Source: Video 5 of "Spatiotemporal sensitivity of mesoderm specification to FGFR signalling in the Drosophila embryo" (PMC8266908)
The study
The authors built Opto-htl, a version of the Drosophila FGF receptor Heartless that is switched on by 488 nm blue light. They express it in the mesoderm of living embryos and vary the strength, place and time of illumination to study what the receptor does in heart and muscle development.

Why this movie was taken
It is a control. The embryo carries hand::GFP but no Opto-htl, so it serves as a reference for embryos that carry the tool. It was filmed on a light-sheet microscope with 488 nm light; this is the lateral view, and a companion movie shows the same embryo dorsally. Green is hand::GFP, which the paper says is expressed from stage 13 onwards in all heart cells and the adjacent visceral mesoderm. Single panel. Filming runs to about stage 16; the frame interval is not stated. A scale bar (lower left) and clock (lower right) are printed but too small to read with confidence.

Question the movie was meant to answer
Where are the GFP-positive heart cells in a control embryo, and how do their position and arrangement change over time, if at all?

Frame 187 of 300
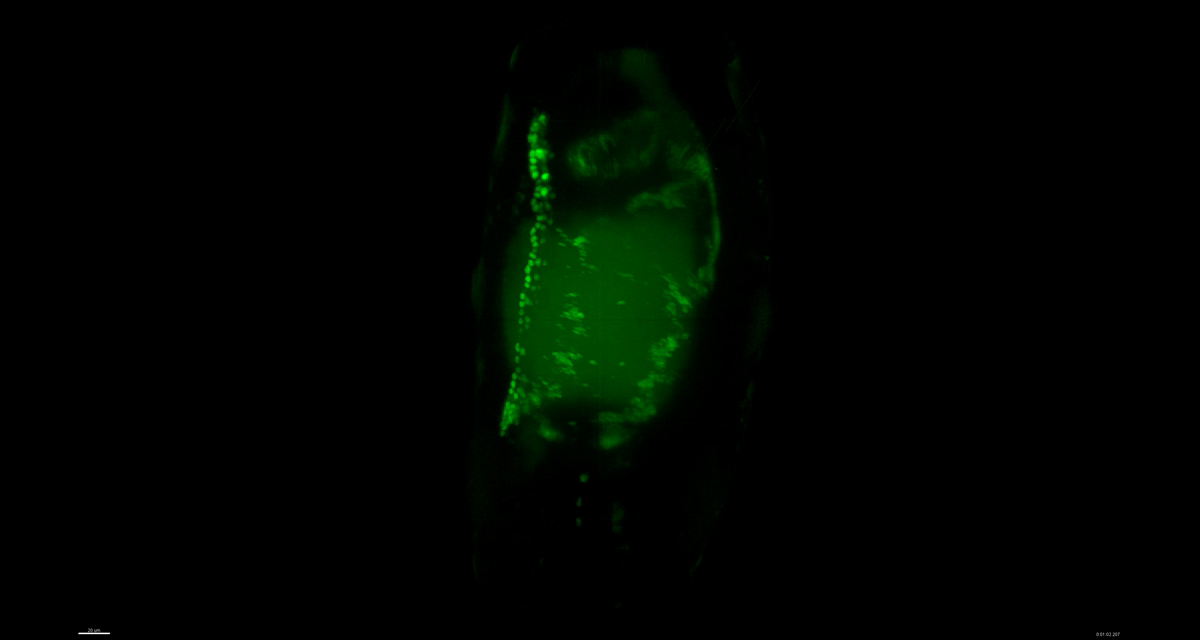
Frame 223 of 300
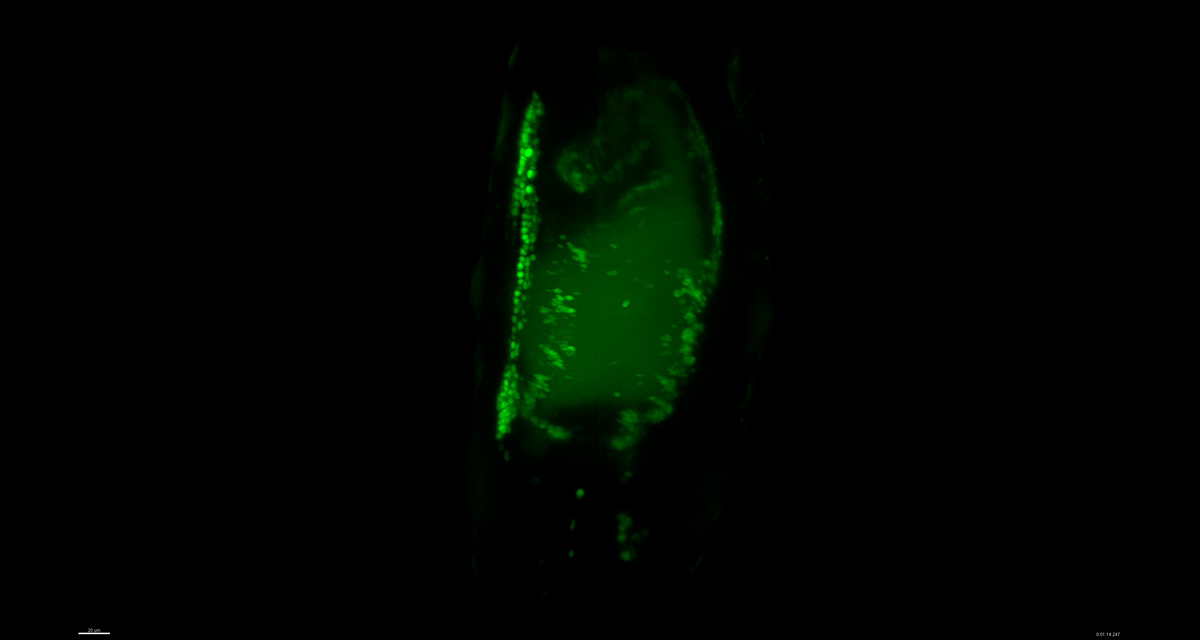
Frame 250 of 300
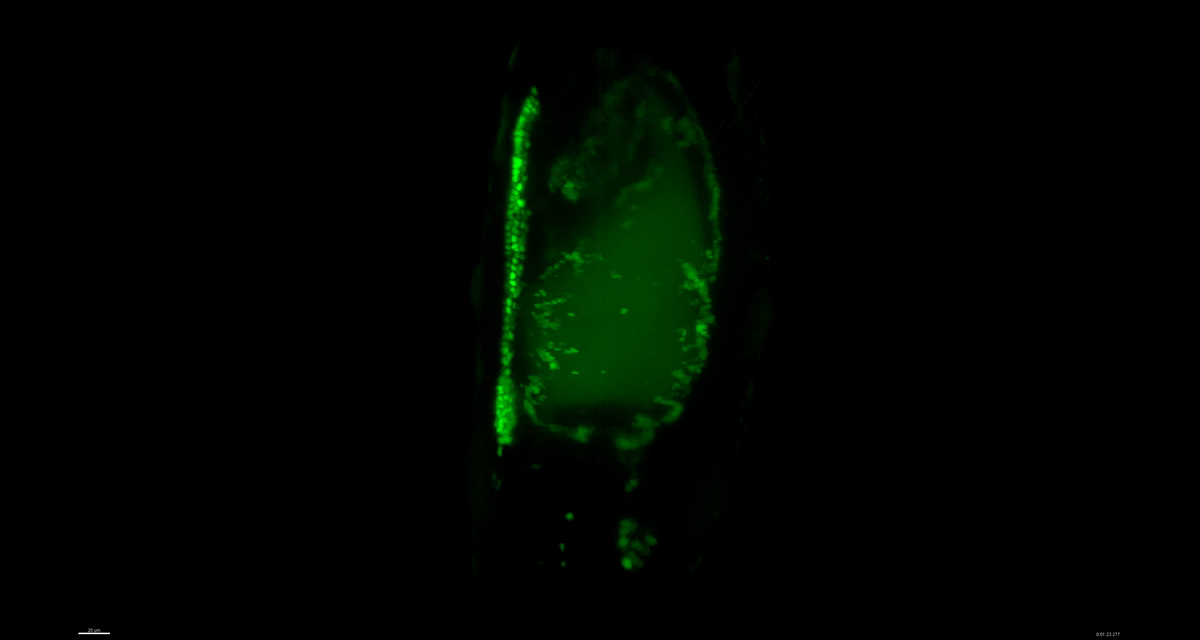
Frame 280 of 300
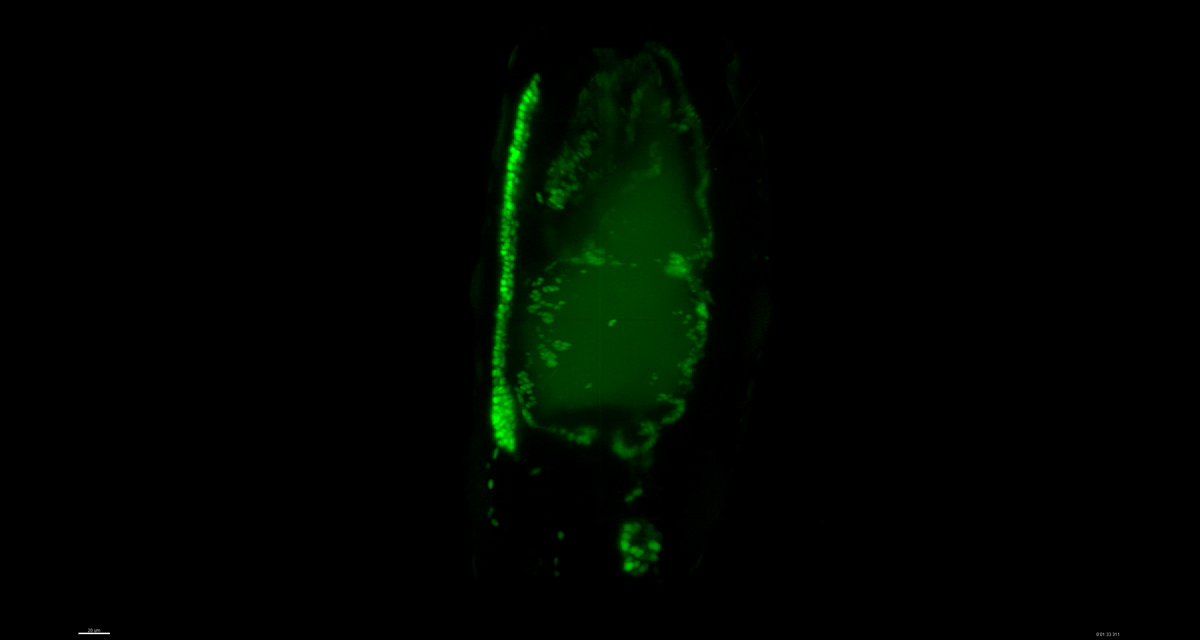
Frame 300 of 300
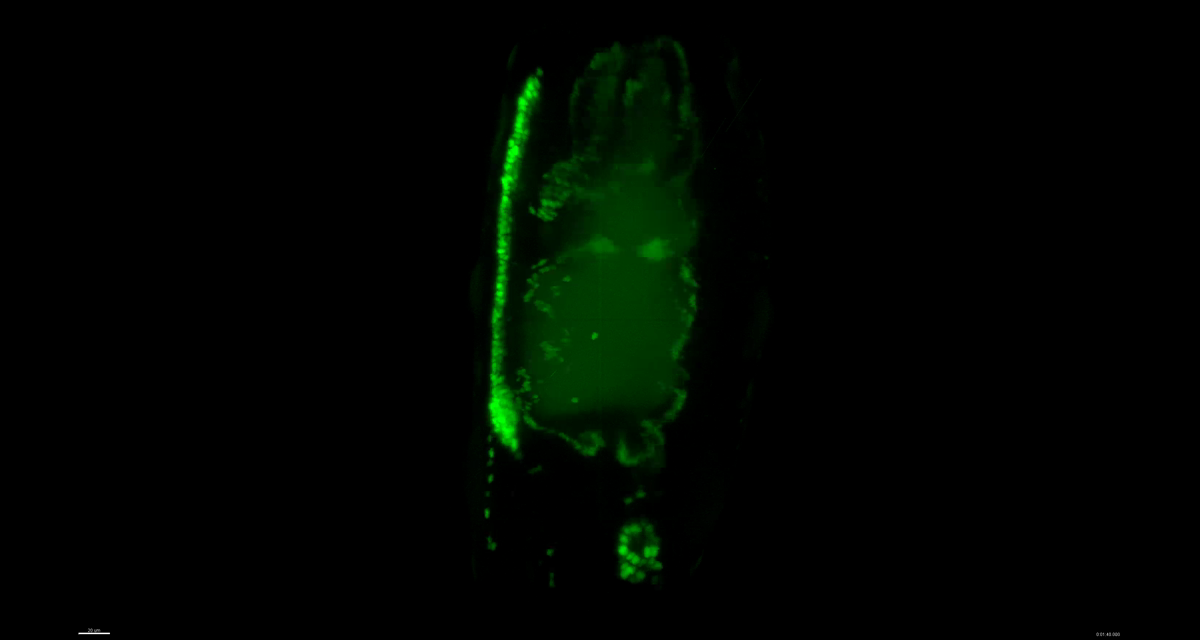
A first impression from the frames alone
The gut-muscle layer changes character at the future constriction site before any pinch is seen. In the frames, the ventral visceral band is thin, smooth and continuous posterior to one level, and spotty with streaked cell clusters anterior to it. This transition is visible from about frames 171-197, and the ventral indentation appears at nearly the same level by frames 265-280. Other work places the central midgut constriction at a boundary between visceral mesoderm domains under different Hox control (Ubx anteriorly, abd-A posteriorly). The inference is that this reporter may reveal a regional difference in muscle cell shape, packing or depth that prefigures the constriction. A depth difference between thick midgut wall and yolk-covered wall could produce the same contrast.

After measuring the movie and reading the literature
Gut muscle pattern changes near later pinch site
In one normal fly embryo, the glowing gut-muscle layer is clumpy in front of one level and smooth behind it before the gut visibly pinches close to that level, but gut shape and uneven timing along the gut could explain this and it has not been shown in a second normal embryo.

The fly embryo's midgut starts as a yolk-filled sac wrapped by muscle and is then pinched into chambers. The first reader saw the ventral muscle layer as smooth behind one level and clumpy in front, with the first pinch later near that level. The tests that would settle the cause (Hox staining, mutants, a z-stack, a second control embryo) cannot be run here, and the one independent embryo did not show a fixed step.

In this embryo the texture difference is real. The anterior band was rougher than the posterior in 43 of 43 time points under six measurement settings, by a median of 1.7-2.2 fold, with brightness equal around frames 205-214.

The match in position is looser than the first reader implied. The step lay at y 280-292 in 14 of 14 time points from frame 181 to 220. Tissue from the notch, tracked back to frame 205 in 21 ways, lay at y 278-309, median 295. The two agree within about 25 px, with the notch slightly anterior on average. The boundary finders fail after frame 223. The outline did not begin to pinch until about frame 250, so the step came first by about 22 time points.

Geometry adds contrast early: anterior clumps lie 18-30 px inside the outline at frames 169-187, the posterior band at its edge. Yet when both lie at the margin the difference persists at 1.5-2.1 fold, and the posterior band is narrow, not blurred wide. Spot counts over the whole gut face showed no step. The dorsal view of the same embryo agrees by eye and on one flank only. In the Opto-htl embryo the anterior is rougher early on, but the boundary wanders and at times reverses, as spreading that advances front to back would do.

The source paper shows visceral patches without comment. Published work already places the middle constriction at the posterior Ubx edge, with endoderm cells stretched beforehand (PMC9275821), a channel gene marking the muscle site early (PMC11977022) and crowded nuclei in anterior gut muscle (PMC8126412). In the passages I read, none reports a muscle-texture boundary at this level.

Commitment: regional muscle progress plus gut geometry is most likely (60%); direct Hox control of texture is possible (20%) and untested. The claim covers one embryo.

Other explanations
1. Hox-domain boundary sets the texture (first reader), about 20%. Test needed: Ubx/Abd-A staining and mutants; cannot be run. For: the middle constriction lies at the posterior Ubx edge (PMC9275821) and the step is near it. Against: match only within about 25 px; no stable matching step in the Opto-htl embryo, though its FGF signalling was disturbed.
2. Depth, overlap or blur in the projection as the whole cause, about 15%. Test needed: z-stack; not available. For: posterior haze in dorsal view; nuclei stacked along the view axis would look smooth. Against: equal brightness, narrow posterior band, contrast survives blurring.
3. Compression or display artefact, about 5%. Blocky patches and repeats occur but 43 of 43 distinct time points agree.
4. Chance match of levels: one embryo, about 17% under a crude uniform null. The forward track starts from the last cluster before the smooth band, so it is partly circular; only the backward tracks count.

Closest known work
Nearest: PMC9275821 (opened as keyword passages): light-sheet imaging of the midgut with Hand-driven GFP muscle; middle constriction at the posterior Ubx edge; endoderm cells near two constriction sites most anisotropic before folding. Left as new: a texture difference in the muscle layer itself near that level.
Others, all opened as passages: PMC11977022: ClC-a, with wg, marks few muscle cells before the constriction; a gene marker, not texture. PMC8126412: crowded, aligned visceral-muscle nuclei in the anterior midgut at stages 13-14; no comparison across the middle constriction in passages read. PMC8722224: HandC-GFP visceral nuclei in four rows, disorganised in Kah mutants with first-constriction defects. PMC1891290: hand reporter in circular muscle; constrictions form without Hand. PMC10508689: circular precursors elongate into a palisade.

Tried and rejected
Results against the reading: en-face spot counts show no step; boundary finders scatter after frame 223; right dorsal flank shows the opposite or no trend; backward tracks spread over 31 px; outline notch 7-14 px anterior of the tracked spot; Opto-htl step unstable and sometimes reversed. Dropped: automated dorsal outlines and narrow-window notch level, which hit its search limit (redone). First script failed on an import.

